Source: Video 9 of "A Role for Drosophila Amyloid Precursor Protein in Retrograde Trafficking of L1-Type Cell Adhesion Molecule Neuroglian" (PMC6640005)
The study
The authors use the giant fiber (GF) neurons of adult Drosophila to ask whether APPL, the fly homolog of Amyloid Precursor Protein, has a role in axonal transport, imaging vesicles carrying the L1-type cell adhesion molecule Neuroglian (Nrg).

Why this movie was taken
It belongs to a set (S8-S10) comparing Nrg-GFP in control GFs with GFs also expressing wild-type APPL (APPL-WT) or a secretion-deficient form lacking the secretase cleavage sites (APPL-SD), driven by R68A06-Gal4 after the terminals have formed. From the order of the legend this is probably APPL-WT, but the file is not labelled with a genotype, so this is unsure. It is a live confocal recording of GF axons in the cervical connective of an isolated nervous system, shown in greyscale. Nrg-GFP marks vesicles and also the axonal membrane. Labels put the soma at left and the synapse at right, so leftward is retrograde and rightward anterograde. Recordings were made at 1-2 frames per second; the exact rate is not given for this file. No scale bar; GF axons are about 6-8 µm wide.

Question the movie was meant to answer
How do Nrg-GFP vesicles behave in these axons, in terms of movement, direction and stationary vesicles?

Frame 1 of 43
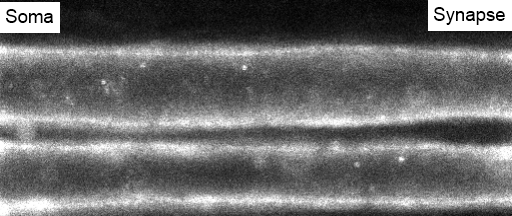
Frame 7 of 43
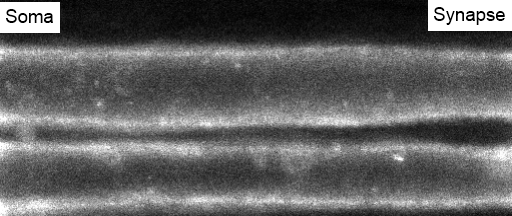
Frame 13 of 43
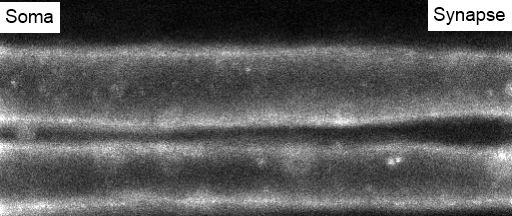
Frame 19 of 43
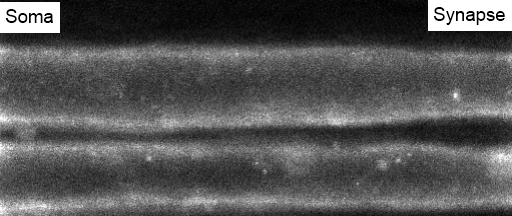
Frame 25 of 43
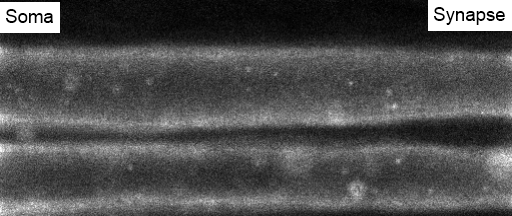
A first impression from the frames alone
A parked vesicle makes a short synapseward excursion, then returns to almost its original place and stays there. The frames show the vesicle jittering at one site, running roughly 1 µm synapseward around frames 8-11, then settling back near its starting position and staying there for many frames. The notes call this a partial reversal, but the near-complete return suggests a home position. An elastic tether to cortex, ER or a microtubule end, loaded by kinesin and then recoiling, would give this pattern. Dynein reversal followed by recapture at the same site would also fit. It would mean that a stationary vesicle can be actively pulled yet held. The tether is inference from one excursion in one vesicle.

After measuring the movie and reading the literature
A paused axon vesicle darts out and back
In a fly giant axon, one jiggling vesicle ran about 1 to 1.6 micrometres toward the synapse and came back within four frames to near its starting place; this is a real back-and-forth movement, but nothing here shows whether an elastic leash or ordinary motor reversal brought it back.

What cannot be decided comes first. One vesicle made one excursion, at 1-2 frames per second, with no marker for microtubules, motors or anchors. The tests that would tell an elastic tether from a motor reversal cannot be run on these files.

The movement itself is real. A bright Nrg-GFP vesicle near the outer membrane of the upper axon jiggles around x = 243, steps soma-ward to 237.5 at frame 7, runs to 254 by frame 10, stays there for three frames and is at 245 by frame 14. That is 11 to 16 px, about 1.1-1.6 µm on an inferred scale. Drift is under about 1.5 px with no matching event, static injected spots are placed to 0.1-0.2 px, and the home site is empty while the vesicle is away. Confined jitter rarely mimics it, in a test designed after seeing the event.

Did it return home? A simple t-test said it stopped short by 2.8 px, but with autocorrelation allowed for this is p = 0.06-0.15, so the immediate return is within jitter, or borderline if all early frames are used. Over frames 14-28 the mean does lie 4.1 px synapse-ward (p = 0.0007-0.014). The return is therefore close at first and looser later.

"Parked" is too strong. Its quiet jitter is 1.5-1.9 px, against 1.4 px or less in 26 of 33 long, low-net-movement tracks in four other movies (some of these may be membrane texture), and it exceeds the paper's +/-0.1 µm definition. Its jitter and its excursion share one slanted axis; no other-movie track is as axis-locked (0 of 33). This suggests one track, which is inference.

Reversals were found in 7 of 92 tracks in five movies including this one, and at least one is probably a mislink. Five of the seven end within about 3 px of their tracked start; random walks that reverse do so 29-44% of the time, so this neither proves nor excludes home sites. The closest repeat is one faint vesicle in Video_2. No genotype effect is claimed.

My preferred reading, at about 60%, is a motor-engaged paused vesicle that ran and reversed. A compliant tether remains at about 22%. The three-frame hold and the later shift count mildly against it, the good immediate return counts for it.

The passages read do not describe such excursions, though kymographs in Figures 1, 2, 3 and 5 show wiggles and reversals. Motor-engaged, line-like jiggling pauses with occasional slips are published (PMC12937800). What remains is one new example in an adult giant axon.

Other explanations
1) Elastic or compliant tether (about 22%). FOR: return within jitter at f14-18; MSD levels off. AGAINST: three frames held at full reach; mean shifted at f14-28; return steps no faster than outward steps (not decisive at this frame rate).
2) Riding on a bending or sliding microtubule or organelle (about 12%). FOR: motion on one line. AGAINST: membranes and lower axon do not follow. Not testable without a marker.
3) Two vesicles exchanged (about 2%). AGAINST: home empty, single peak.
4) Drift or display artefact (about 1%). AGAINST: checks.
5) Confined diffusion alone (about 3%). AGAINST: AR(1) test, post hoc.

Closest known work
Nearest: PMC12937800 (opened, passages). Same: Rab6A/Rab5 vesicle pauses show confined jiggling along microtubule-like strips, motors pulling against viscoelastic tethers or obstacles, and occasional slips. Differs: other cargo and cells; no named home return in the passages read. What is left as new: one example in an adult fly giant fibre with Nrg-GFP of a >1 µm run and near-return.
PMC10662051 (opened, passages): same, pauses and reversals of dynein/kinesin-3 vesicles; differs, in vitro.
PMC7873188 (opened, passages): same, axonal vesicles pause and sometimes reverse at microtubule ends; differs, C. elegans, reversals a small fraction.
PMC5570280 (opened, passages): same cargo and axon; differs, counts and speeds, no excursions in passages read.
PMC4674899 (abstract only): artificial elastic tether on endosomes.

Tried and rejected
My earlier claim that the imperfect return meets the reader's refuting condition was withdrawn for f14-18 after allowing for autocorrelation. My earlier use of the bright lower-axon vesicle as a reversal that stays displaced was also withdrawn: it arrived from x about 360, paused near 328, went to 322-324, ran to 338 and was at 334 in the last frame; it wanders and the movie ends. Failed phase-correlation call replaced by shift search. First tracker picked up membrane texture, replaced. A faint spot moving synapse-ward in f39-43 cannot be tied to this vesicle, undetected in f33-38. The Video_8 track at x 346 is probably a mislink. Fits at the width bound (f2, f7, after f28) left out of the good-frame statistics.

